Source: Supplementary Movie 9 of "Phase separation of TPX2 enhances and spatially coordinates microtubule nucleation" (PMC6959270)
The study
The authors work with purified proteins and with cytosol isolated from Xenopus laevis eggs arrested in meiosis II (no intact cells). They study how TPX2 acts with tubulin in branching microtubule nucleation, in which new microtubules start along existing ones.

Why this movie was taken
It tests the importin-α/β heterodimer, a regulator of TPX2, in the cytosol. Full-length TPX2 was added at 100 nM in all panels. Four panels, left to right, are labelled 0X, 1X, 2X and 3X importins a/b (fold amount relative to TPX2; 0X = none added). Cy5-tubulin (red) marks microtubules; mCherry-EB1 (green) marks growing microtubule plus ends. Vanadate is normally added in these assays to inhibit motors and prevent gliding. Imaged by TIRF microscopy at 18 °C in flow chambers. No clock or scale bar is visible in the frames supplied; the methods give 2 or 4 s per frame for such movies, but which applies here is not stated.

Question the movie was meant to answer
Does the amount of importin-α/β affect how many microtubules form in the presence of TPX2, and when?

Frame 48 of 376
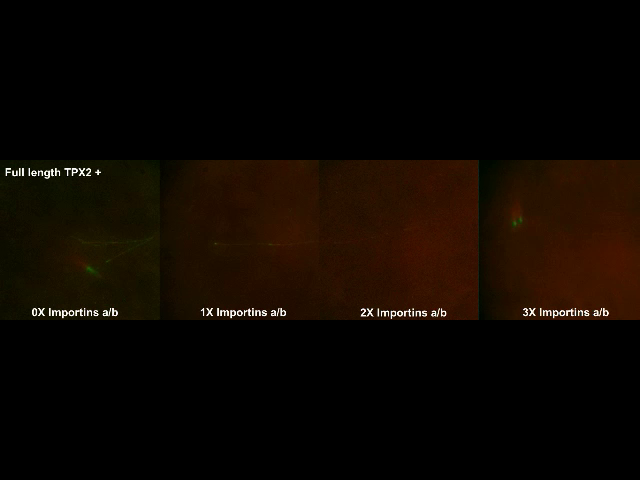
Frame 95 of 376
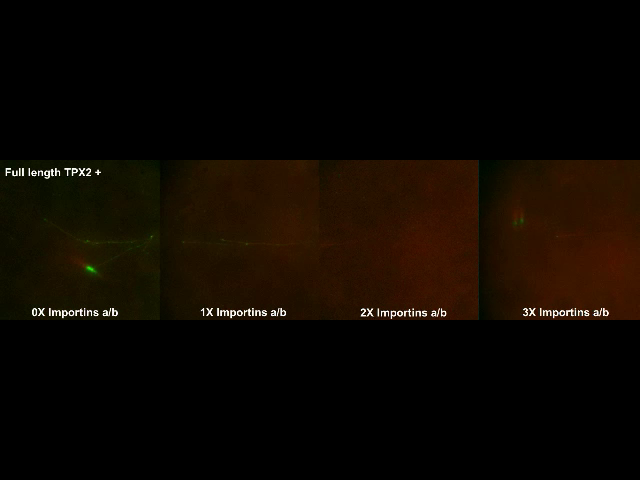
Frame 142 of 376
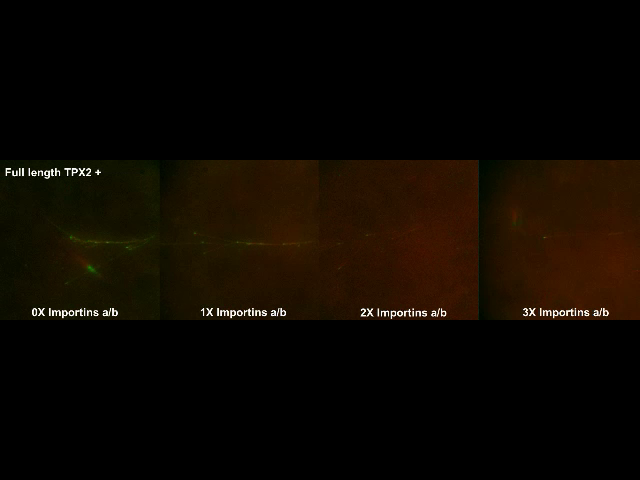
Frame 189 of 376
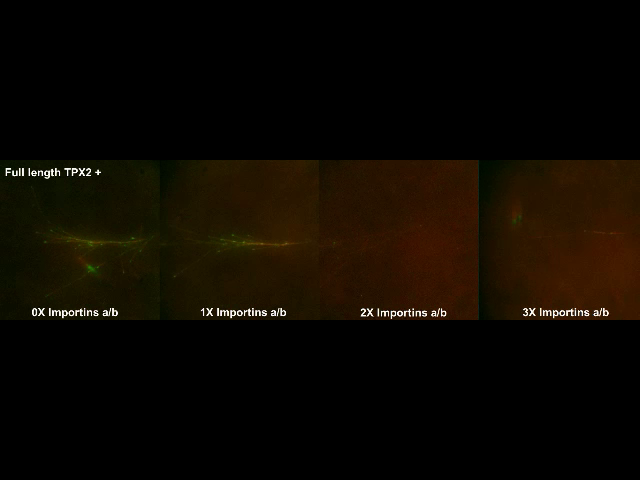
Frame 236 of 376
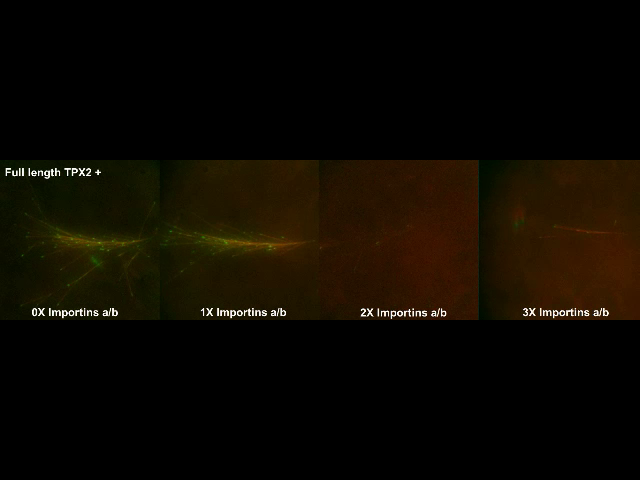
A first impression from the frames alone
Follower plus ends stop progressing at one place, pile up, then resume together. Seen: the leading follower EB1 comet reaches the bend by about frame 108. Through frames 118, 129, 140 and 142 the follower front is at nearly the same place, while four or five comets gather there. By frames 151-161 it advances again, and a splayed group of ends has passed the bend by 172-189. The pioneer had crossed this site without an obvious stop, but its far segment becomes very dim. Inference: ends may undergo repeated catastrophe or pausing at a local barrier (a crossover, lattice bend, surface defect or bound cluster), with escape once several ends arrive; a local nucleation burst could also make a cohort. The trivial alternative is that the lattice lifts out of the TIRF layer here, so tips disappear at a fixed point. The notes describe steady elongation and do not mention this stall.

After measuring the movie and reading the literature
Growing filament tips repeatedly vanish near one spot
In one microtubule bundle the growing front stayed near a bend for about 40 frames, not because tips visibly stopped but because four times out of four the leading tip grew in, was lost within a few pixels, and growth restarted a short way behind.

The test that would settle the mechanism, following tubulin lattice at each follower tip, cannot be run on this merged, compressed video; and the tracker comparison that should show whether the place is special was inconclusive. What follows concerns one site in one panel.

In the panel without importin, microtubules branch from a horizontal trunk and grow leftward. The first reader saw the follower front stand still at a bend and inferred stopped ends that piled up and resumed together. The standing front is there, but it is an envelope. The leading tip traces a sawtooth: in 4 of 4 excursions between frames 101 and 141 it was lost at x 64-69, fell back 5-8 pixels and grew in again. Kymographs show sloping streaks that end. Signal ahead of the retreated end falls each time in green, less consistently in red. How many microtubules these excursions represent is unknown.

The pioneer did not cross freely, as was claimed. It faded at x about 67 around frames 29-32, its lattice shrank back some 10 pixels in view, and it cleared the place only after frame 54. This single visible retreat is the best evidence for catastrophe and rescue; for the followers it is inferred.

Some measurements go the other way. A bright blob in the same panel dimmed at three of the four losses, and the trunk dimmed slightly at two, so focus fluctuation may contribute. It would not explain the 8-10 frames of regrowth. Three automatic tracks near the site are slow, so pausing is not excluded. Drift and codec keyframes do not explain the pattern.

Is the place special? A memoryless model makes four or five losses so close together unlikely (0.05-1.5%), but it assumes independent ends, and the site was picked because it looked odd. Comets are lost along the whole trunk and in the 1X panel, and after frame 142 only 5 of 9 tracks end here. No obstacle is visible. None of three other movies gave a clear same-site series. I put chance slightly ahead of a local hotspot. The escape coincides with more tubulin signal and more tips near the bend, so numbers alone may explain it.

The source paper counts EB1 comets and, in what I read, does not analyse tip behaviour. The nearest paper, on the same assay, reports EB1 spots vanishing in pause or catastrophe, and calls catastrophe infrequent there. Barrier-induced catastrophe is known with fabricated walls. The event is probably ordinary dynamic instability, with an unproven local hotspot.

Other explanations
(1) Tips paused at a barrier, queued and released: about 8%. Sloping streaks argue against; three slow automatic tracks and clustered comets at 135-146 argue for. (2) Tips leaving the TIRF layer, bundle flexing or focus fluctuation: about 18%. For: fixed place, dim pioneer beyond, blob dimming at 3 of 4 losses. Against: the pioneer stays visible past the bend, its lattice visibly retreats, and each follower tip takes about 8-10 frames to regrow, which a brief flicker would not give. (3) Codec or drift: about 3%. Remaining few per cent: other. Not exclusive of the above: more ends arriving or nucleating explains the escape; lattice signal at x70-78 rises over frames 130-155. A surface defect, crossing filament or bound cluster as a cause is untested; none is visible.

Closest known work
PMC6519983 (opened) is nearest: same assay with vanadate; EB1 spots disappear in catastrophe or pause, gaps are merged, growth 8.3 versus net 5.3 um/min. Same elementary event; left as new is only a possible clustering of losses at one site, n=1. It also says catastrophe is of low frequency in that assay, which goes against frequent catastrophe here. PMC6035287 (opened): purified microtubules at fabricated barriers stall, slide or buckle, with more catastrophe when stalled, especially with EB3; a known barrier and static contact, neither shown here. PMC7280784 and PMC8713758 (abstracts only): lattice defects affect rescue or catastrophe.

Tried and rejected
Automatic comet tracking, loss per 7 px window: x60-67 5 of 5 and x67-74 2 of 5 before frame 142; most other windows 30-70%; linking failures contaminate it, so it does not establish a hotspot. After frame 142 5 of 9 at x60-67, like other windows. Lattice-intensity test on a fixed path: noisy. Lower 0X branch kymograph: covered by the label. Movies 5-7: no clean matching case.

